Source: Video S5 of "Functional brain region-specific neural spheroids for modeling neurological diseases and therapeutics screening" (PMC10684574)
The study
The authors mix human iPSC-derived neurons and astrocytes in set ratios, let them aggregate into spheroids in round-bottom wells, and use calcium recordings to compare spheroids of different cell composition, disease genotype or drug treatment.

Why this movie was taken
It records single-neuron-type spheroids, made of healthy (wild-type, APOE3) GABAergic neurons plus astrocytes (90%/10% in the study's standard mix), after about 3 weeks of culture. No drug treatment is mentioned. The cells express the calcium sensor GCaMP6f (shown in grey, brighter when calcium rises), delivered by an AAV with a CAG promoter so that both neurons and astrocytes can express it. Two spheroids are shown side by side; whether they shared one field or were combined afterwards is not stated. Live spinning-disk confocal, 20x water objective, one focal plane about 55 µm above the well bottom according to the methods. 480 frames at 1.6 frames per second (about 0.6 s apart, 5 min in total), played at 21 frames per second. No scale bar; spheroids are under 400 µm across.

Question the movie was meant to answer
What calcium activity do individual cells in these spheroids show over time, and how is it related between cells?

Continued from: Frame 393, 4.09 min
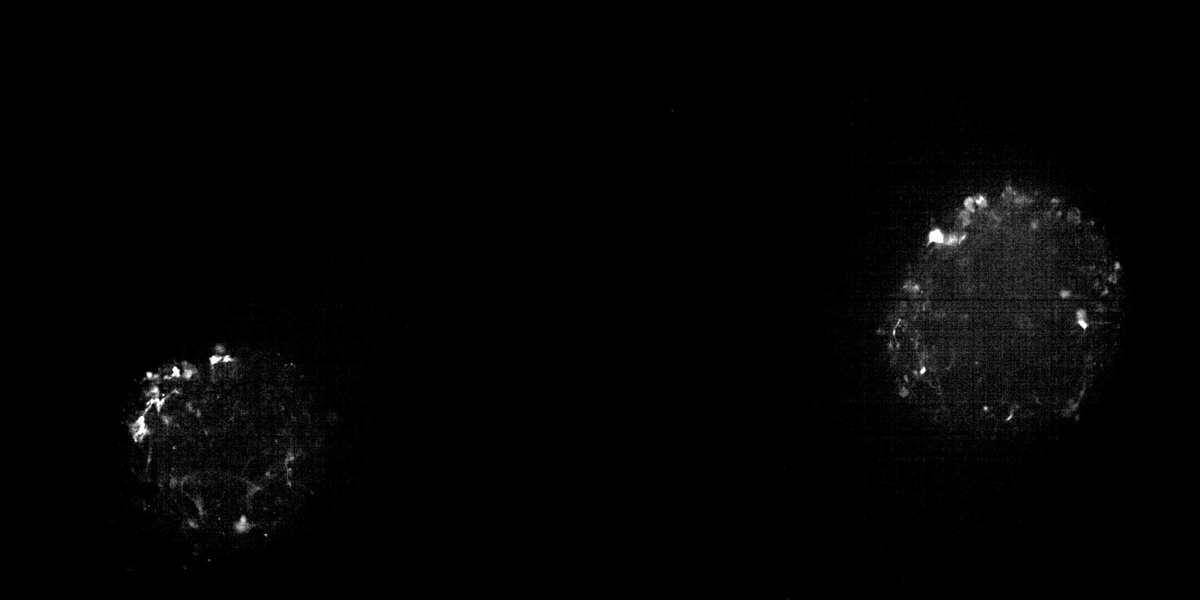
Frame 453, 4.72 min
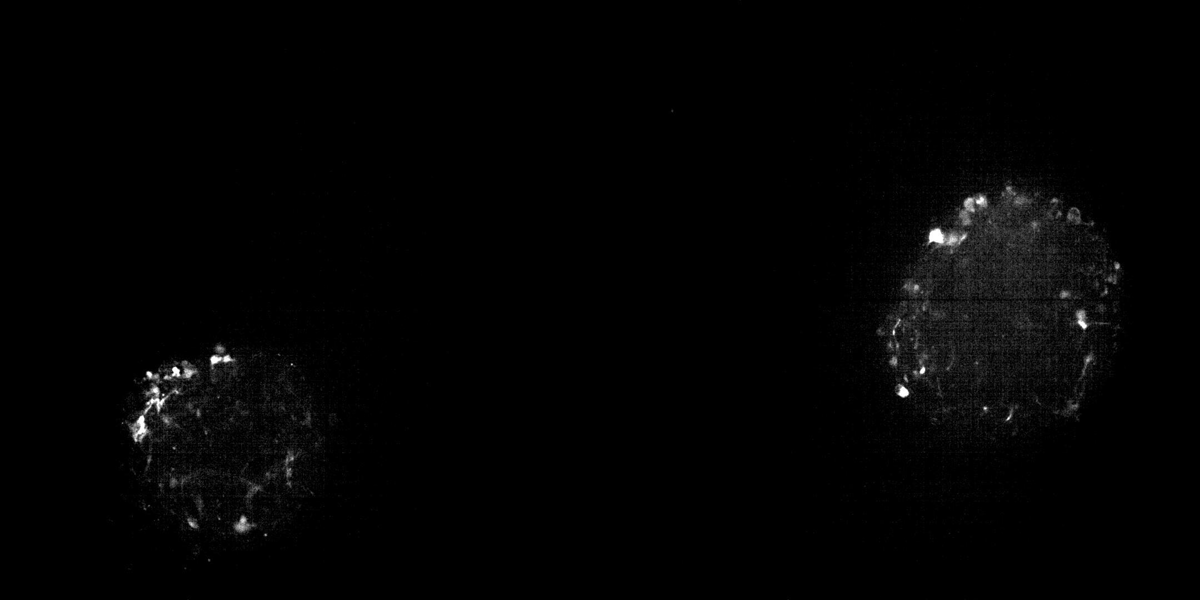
The smaller spheroid's network settles back to bursts about every 8 seconds, and its far-flank soma now follows every one. The inner soma, the lower-edge region, the small outer cell and this flank soma light together near 4.10, 4.25, 4.39, 4.53 and 4.68 min, dimming between. Reliable recruitment of a cell that earlier skipped bursts suggests stronger drive or higher excitability. A patch near the opposite rim steps up at 4.54 min and stays raised, a slower event that does not follow each burst.

The larger spheroid's lower-flank soma fires at 4.15, 4.38 and 4.60 min, about 13 seconds apart. The first two events last roughly 4 seconds; the third is longer and still high at the end. The opposite soma stays at baseline through the first two and joins only near 4.70, about 6 seconds after the third begins. The small cell above the cycling soma and the upper end of the long process rise at that same moment, so those three may share a brief input, while the cycling soma was already active. Because it is active so often, overlap with it is expected by chance.

The long process also brightens alone at 4.27 min, and the ring-shaped rim soma at 4.42 and 4.68. The two spheroids again keep separate timing.

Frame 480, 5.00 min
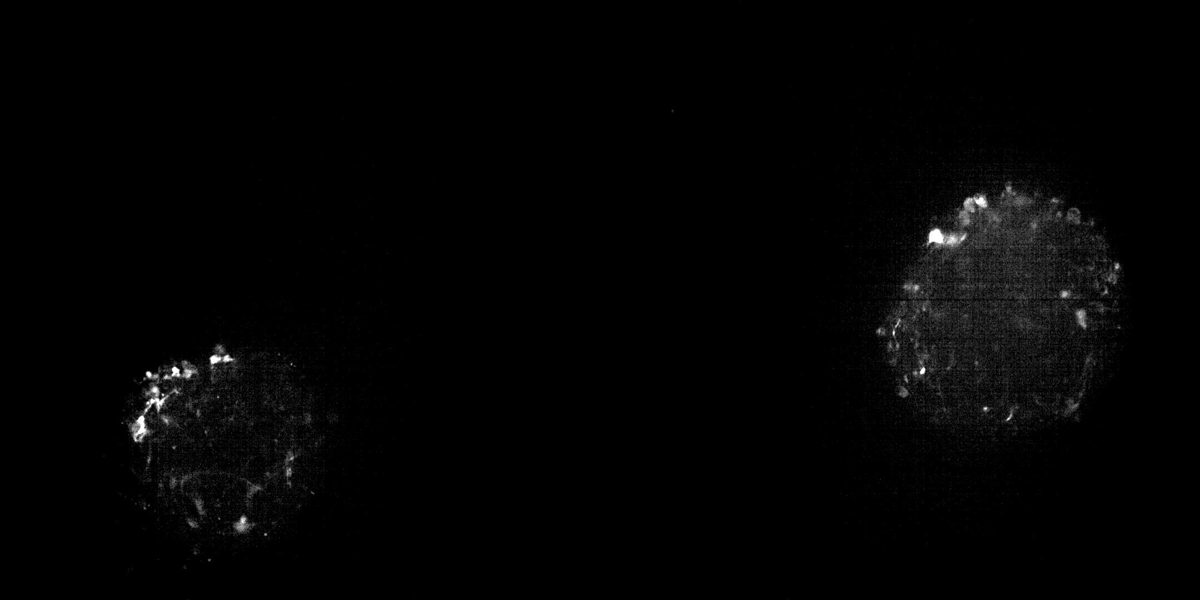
The smaller spheroid ends as it ran, with cells across it bursting together at about 4.83 and 4.97 min. The inner soma, the lower-edge region and the small outer cell take part, and the far-flank soma joins both. A spot near that soma flashes at 4.90 to 4.95 and is gone by 5.00, another local event outside the bursts.

In the larger spheroid, the two flank somata recover at nearly the same time and then separate. The opposite soma starts to fall at about 4.74 min and the cycling lower-flank soma at 4.78; the latter loses about half its rise within 2 seconds. This shows fast calcium clearance but does not identify the cells. The opposite soma rises again at 4.84 to 4.86, weakly at its lower end, while the cycling soma stays low through 5.00. The small cell above the cycling soma and the ring-shaped rim soma both rise near 4.92, another coincidence that may be chance.

Over the recording, activity is neither fully independent nor a single all-cell burst. A scattered group in the smaller spheroid fires in step, a smaller set does so in the larger one, and its most conspicuous cells keep their own schedules. The shared bursts show that coordination arises without added glutamatergic neurons, probably through depolarising GABA or gap junctions, neither of which is tested here.

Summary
These spheroids combine GABAergic neurons with a minority of astrocytes, and no glutamatergic neurons were added. GCaMP6f reports calcium entering neurons as they fire, or released from stores, typically more slowly, in astrocytes. In the smaller spheroid, cells up to half its width apart (a lower-edge soma and nearby process, a soma inside the upper cluster, a small outer cell and usually a far-flank soma) burst together about every 8 seconds, over 30 times. The group paused together from about 3.2 to 3.4 min and restarted together. A branched cell there rose slowly around 1.8–2.0 min and recovered by about 2.7. In the larger spheroid, a spot inside the top rim and a small inner soma kept a weaker shared rhythm of about 7 seconds. Its most conspicuous cells did not: a lower-flank soma had 13 events of about 4–16 seconds, and an opposite-flank soma had about ten. Average signal fell over 5 minutes, consistent with bleaching, though lower calcium could contribute.

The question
Individual cells show rhythmic bursts, irregular longer events or slow plateaus. Cells are partly synchronised within a spheroid. Among 60 active spots in each, half of the well-separated pairs in the smaller spheroid, and about a sixth in the larger, were correlated beyond the 99% level for time-shifted traces, where about 1% is expected. The paired rhythms remain after subtracting each cell's surroundings, so neither illumination nor haze explains them. The two spheroids' whole signals are uncorrelated (r about 0.02). The larger spheroid's two flank somata overlap no more than chance, including the joint events near 3.0 and 4.7 min. The upper end of the long process does overlap with the opposite-flank soma more than chance, so those two are probably linked. One plane, display saturation, 0.6-second frames and no cell-type marker limit the answer; direction of influence cannot be read.

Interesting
1. The smaller spheroid's group bursts without added glutamatergic neurons. GABA may still be depolarising: early hippocampal network bursts, driven by GABA with glutamate, recur at 0.05–0.5 Hz [PMC5572250]. Gap junctions are an alternative; in human LUHMES cultures, including spheroids, with potassium channels blocked, they synchronise calcium oscillations near 0.2 Hz independently of chemical synapses [PMC12607754]. Synchrony is quite certain, its cause is not. Picrotoxin, bumetanide, glutamate blockers and gap-junction blockers would separate these.

2. The lower-flank soma is active about 40% of the time and follows no other visible cell. It could be an intrinsically bursting neuron or an astrocyte with repeated store release. Independence is fairly certain, identity is not. Patch recording, tetrodotoxin and marker staining would test this.

3. The branched cell holds raised calcium for tens of seconds, and a neighbour peaks some 15 seconds later. This could be a slow astrocyte signal passing between cells, or sustained entry in neurons. My confidence in an astrocyte is low. An astrocyte-restricted sensor and blocking store release would decide.

